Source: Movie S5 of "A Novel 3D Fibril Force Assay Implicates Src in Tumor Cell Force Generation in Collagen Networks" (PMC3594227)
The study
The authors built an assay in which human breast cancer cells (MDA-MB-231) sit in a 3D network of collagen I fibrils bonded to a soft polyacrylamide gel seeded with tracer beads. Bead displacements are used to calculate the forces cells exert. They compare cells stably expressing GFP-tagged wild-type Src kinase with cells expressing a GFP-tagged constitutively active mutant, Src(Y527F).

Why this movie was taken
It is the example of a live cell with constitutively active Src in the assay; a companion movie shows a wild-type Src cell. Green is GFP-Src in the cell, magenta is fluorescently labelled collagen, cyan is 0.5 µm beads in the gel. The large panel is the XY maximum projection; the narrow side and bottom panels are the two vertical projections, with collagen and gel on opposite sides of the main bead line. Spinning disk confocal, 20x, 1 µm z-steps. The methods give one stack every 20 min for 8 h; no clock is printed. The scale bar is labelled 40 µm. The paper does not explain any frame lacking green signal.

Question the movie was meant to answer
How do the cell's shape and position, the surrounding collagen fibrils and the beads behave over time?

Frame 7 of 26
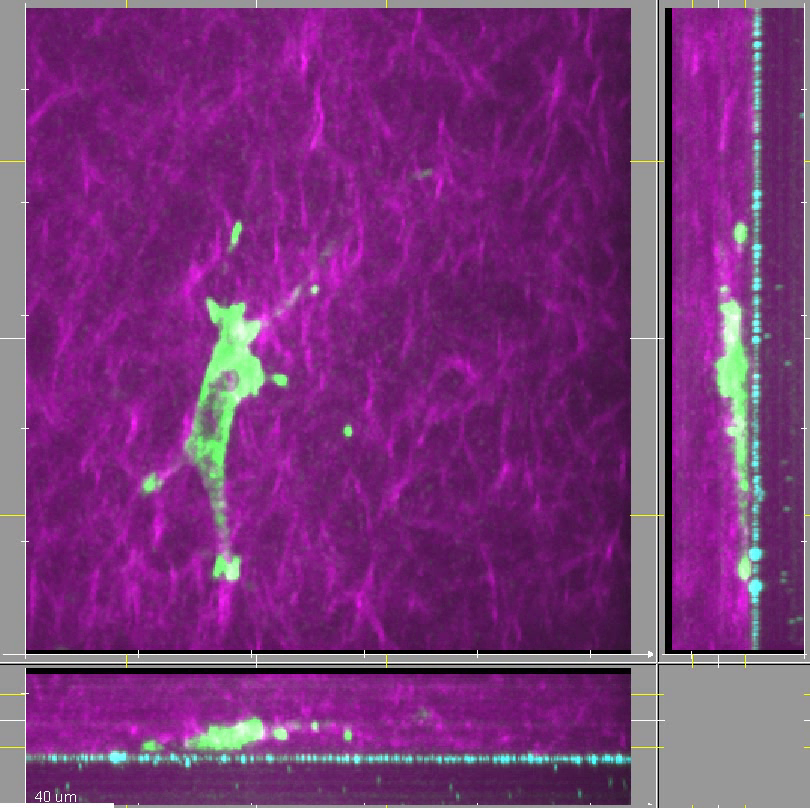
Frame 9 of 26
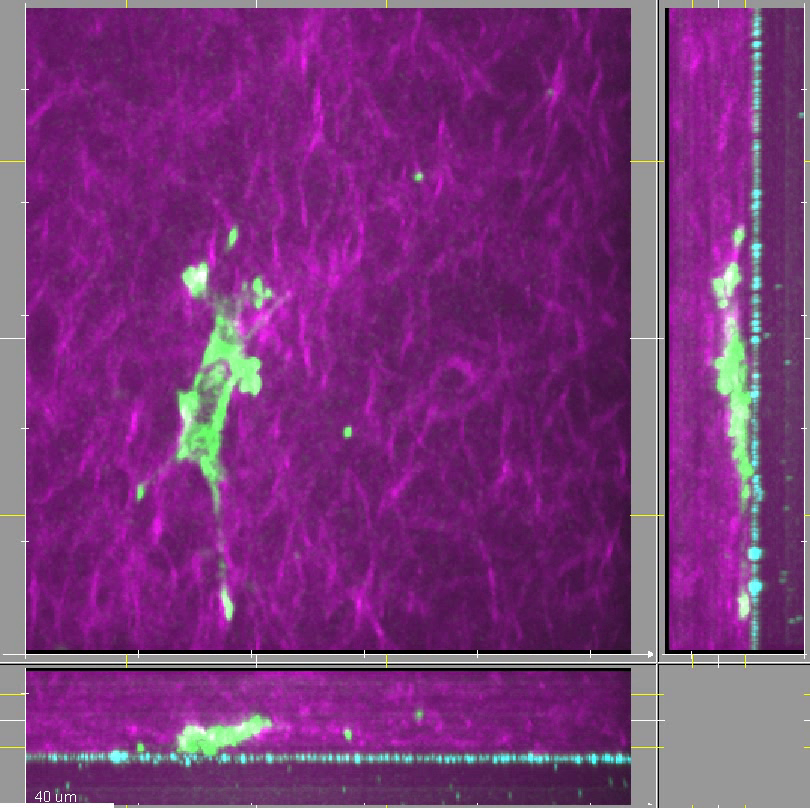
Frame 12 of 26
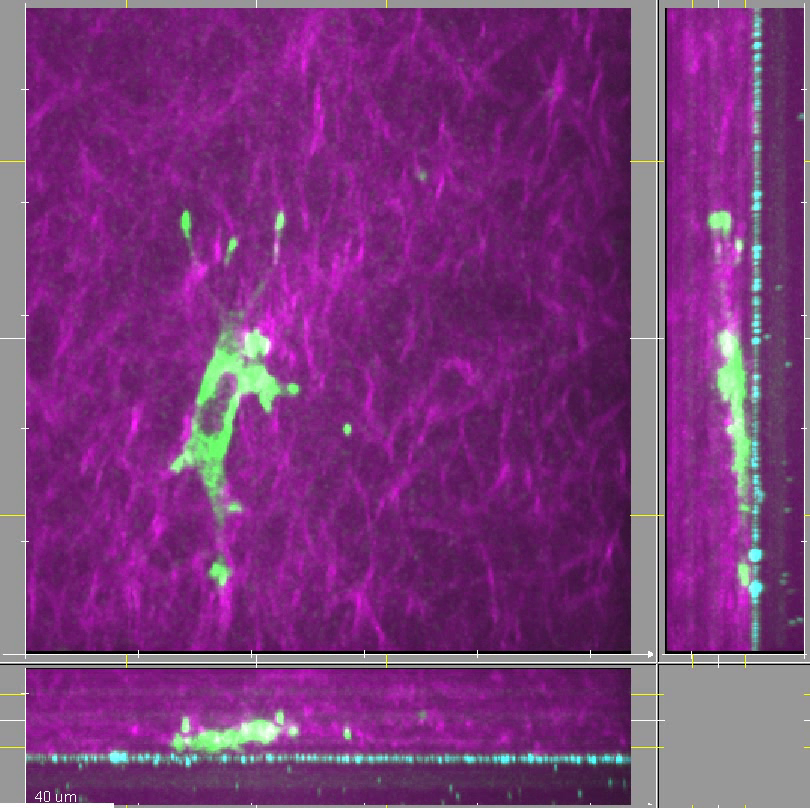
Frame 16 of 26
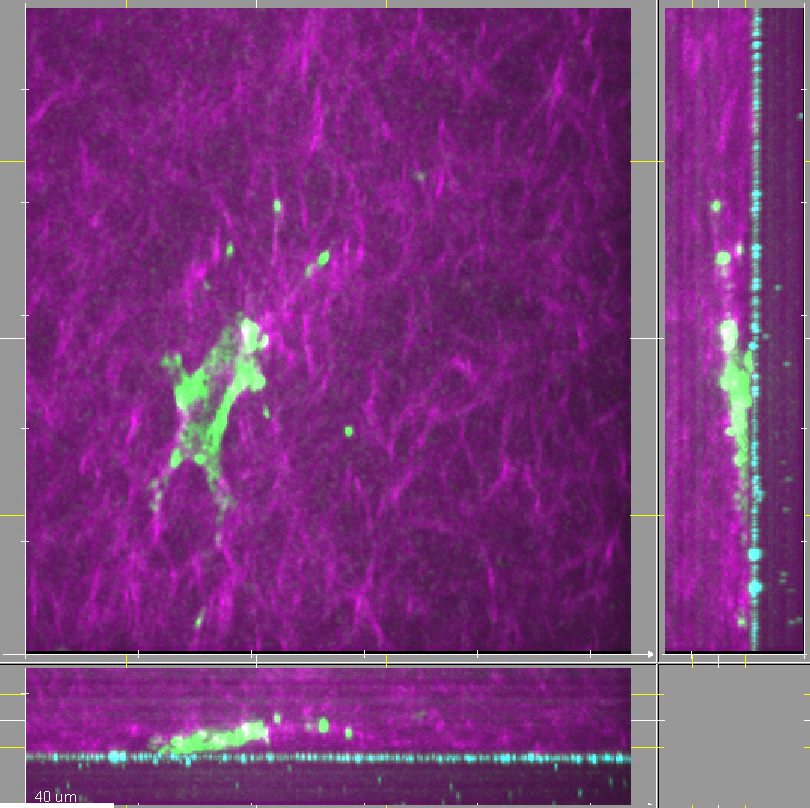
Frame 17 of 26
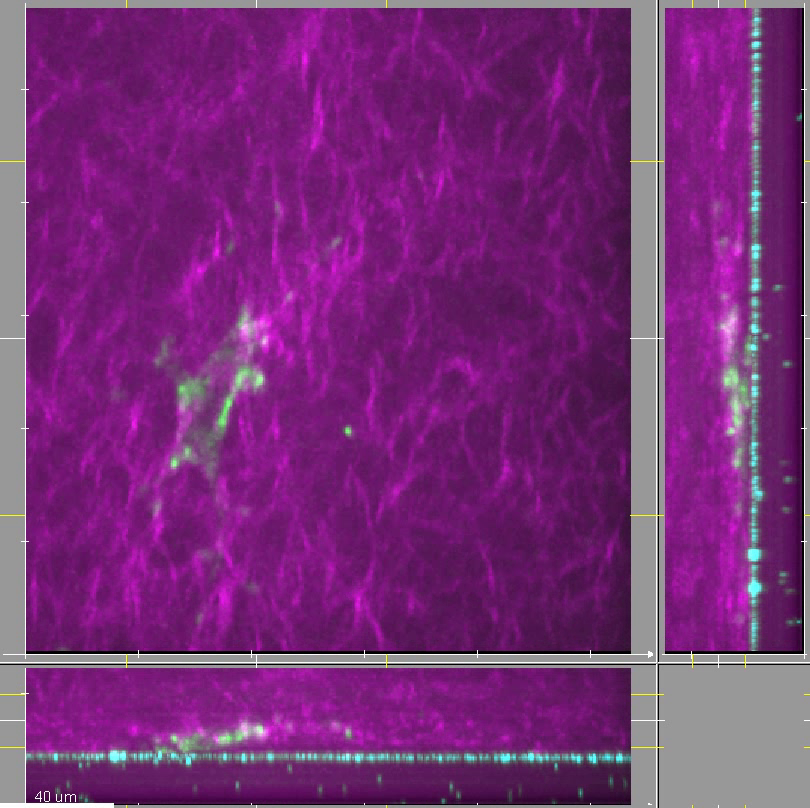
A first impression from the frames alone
One foothold on the lower arm is reused for hours. Frames: the forked foot sits here at frame 7. After advancing, it slips back and becomes lobed at nearly the same place at frame 12. A cytoplasmic bead sits there again from frame 18 to about 23, by eye within a few micrometres, before moving toward the tip. Inference: a fibril junction, or adhesion material left behind, acts as a lasting docking site. The slip at frame 12 may then be a return to a held point, not a random loss of grip. A narrow pore that traps cytoplasm is the alternative. The notes treat these events separately.

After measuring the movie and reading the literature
Cancer cell arm revisits a fork and reroutes
In one breast cancer cell, a long arm passed a spot in the collagen, slipped back to it, then grew out along a different path, and a small swelling later sat at that same spot for over an hour; the spot is where the two paths part, and nothing shows that it is a lasting grip point.

The evidence is one site on one arm of one cell, with no second long arm to test it on: S7 is the same cell and the wild-type cell has only short arms. Two tests went against the stronger reading. The two real stops do not cluster beyond chance (P 0.08 to 0.18), and the second path of the arm does not lie on a clear pre-existing fibril.

What is seen is solid. After registering to distant fibrils, the forked foot at frame 7, the slipped-back lobe at frame 12 and the bead at frames 18-22 lie within 2-4 um of each other, less than the width of the foot. The bead holds still to about 0.2 um for about 80 minutes. Drift, repeated frames and bleed-through do not explain this. But frame 7 is a passage, not a stop, and static spots occur at other places around the cell too.

The first reader missed that the arm changes route here. In frames 8-11 it runs down a bright collagen streak that existed beforehand. It withdraws, comes out with two tips at frame 13, and from frame 14 takes a left path. The arm's centre line is the same for both periods, within 3 px, down to about y 583; beyond that the routes part, reaching 31 px (13 um) at y 616. The parting begins 5-7 um past the bead, at the front edge of the frame 12 lobe. So the site is the last stretch of shared path before a fork. That a collagen fork causes the withdrawal to end here, or the bead to pause, is inference.

A lasting adhesive anchor is less well supported. In the force movie of this cell, gel displacement at the mapped site peaks as the arm approaches at frame 5 and then stays nearly flat whether or not anything sits there. The test is coarse: colour scales were read by eye, gel displacement is not load on one fibril, and no adhesion marker was imaged. A tight pore can be neither shown nor excluded.

The paper measures number, length and duration of extensions and, in the text and figures looked at, says nothing of forks, returns or halted beads. The nearest paper opened shows protrusions splitting at a crossing fibre, and others being withdrawn, within minutes. Competing arms at junctions and extend-retract cycles of long arms in collagen are also known. What is left is a single slow 3D instance of withdrawal to the parting point and regrowth along the other route. Faster imaging with paxillin and finer collagen images, over many arms, would separate fork, anchor and pore.

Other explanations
1. Lasting adhesive docking site (the reader's), about 15%. For: close return of position; 80 min dwell. Against: gel displacement at the mapped site in S7 peaks at frame 5 (about 0.43 in the movie's units) and is about 0.2-0.25 at frames 7-23 (0.17 at frame 10), whether the site is occupied (12, 18-22) or empty (15-16). Limits: colour-bar maxima read by eye, the field is smooth, and gel displacement is not load on one fibril. No adhesion marker.
2. Narrow pore that traps cytoplasm, about 15%. For: static bead with thin arm on both sides; a wide tip could jam when withdrawing. Not resolved at 20x and so neither supported nor excluded. Compatible with a fork.
3. Coincidence, about 20%. For: two true stops only, P=0.076 to 0.18. Adding frame 7 gives 0.005, but it was picked after looking and is not a stop. Static spots of at least 4 frames occur at about 15 other places, many on or near the cell body and one a fixed debris spot, so dwelling is not special to this site.
4. Artefact (drift, repeated frames, bleed-through), under 3%: registration, no duplicate frames (frame difference 6.4-8.7), fixed green specks lie elsewhere at y about 552 and 585.

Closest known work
Nearest: PMC5662575 (opened). HT-1080 protrusions follow single fibres; one meeting a crossing fibre splits and sends a second protrusion along it; others retract; stability follows adhesion lifetime. Left as new: over hours in 3D collagen, one arm withdraws to the parting point and regrows along the other route, and a swelling later sits there. Observed once.
PMC12757058 (opened): macrophages and endothelial cells on printed networks; competing arms at junctions, losers retract. Differs: 2D pattern, whole-cell choice.
PMC10605924 (opened): long cancer-cell arms in collagen extend and retract at about 21-25 um/h, with bifurcations and lateral blebs; regrowth of new extensions. Similar speed here (17-20 px per frame, about 23 um/h). Differs: spheroids; no reused site in the passages read.
PMC4589685 (opened): fibre alignment directs protrusions; no site-level stops in the passages read.

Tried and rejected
Docking site against S7 displacement: no rise with occupancy. Clustering of the two real stops: not significant. Pre-existing fibre under route 2: weak and off-centre. Site special for dwelling: no, other static spots exist. Local collagen displacement: under about 1.5 px at the junction; jumps of about 5 px at the streak in frames 8-9, where masking of green interferes, not used. Wild-type comparison: arms too short. A check stopped with an error at the last, empty rows and its site-brightness plot was not produced; the centreline table to y 616 is complete.

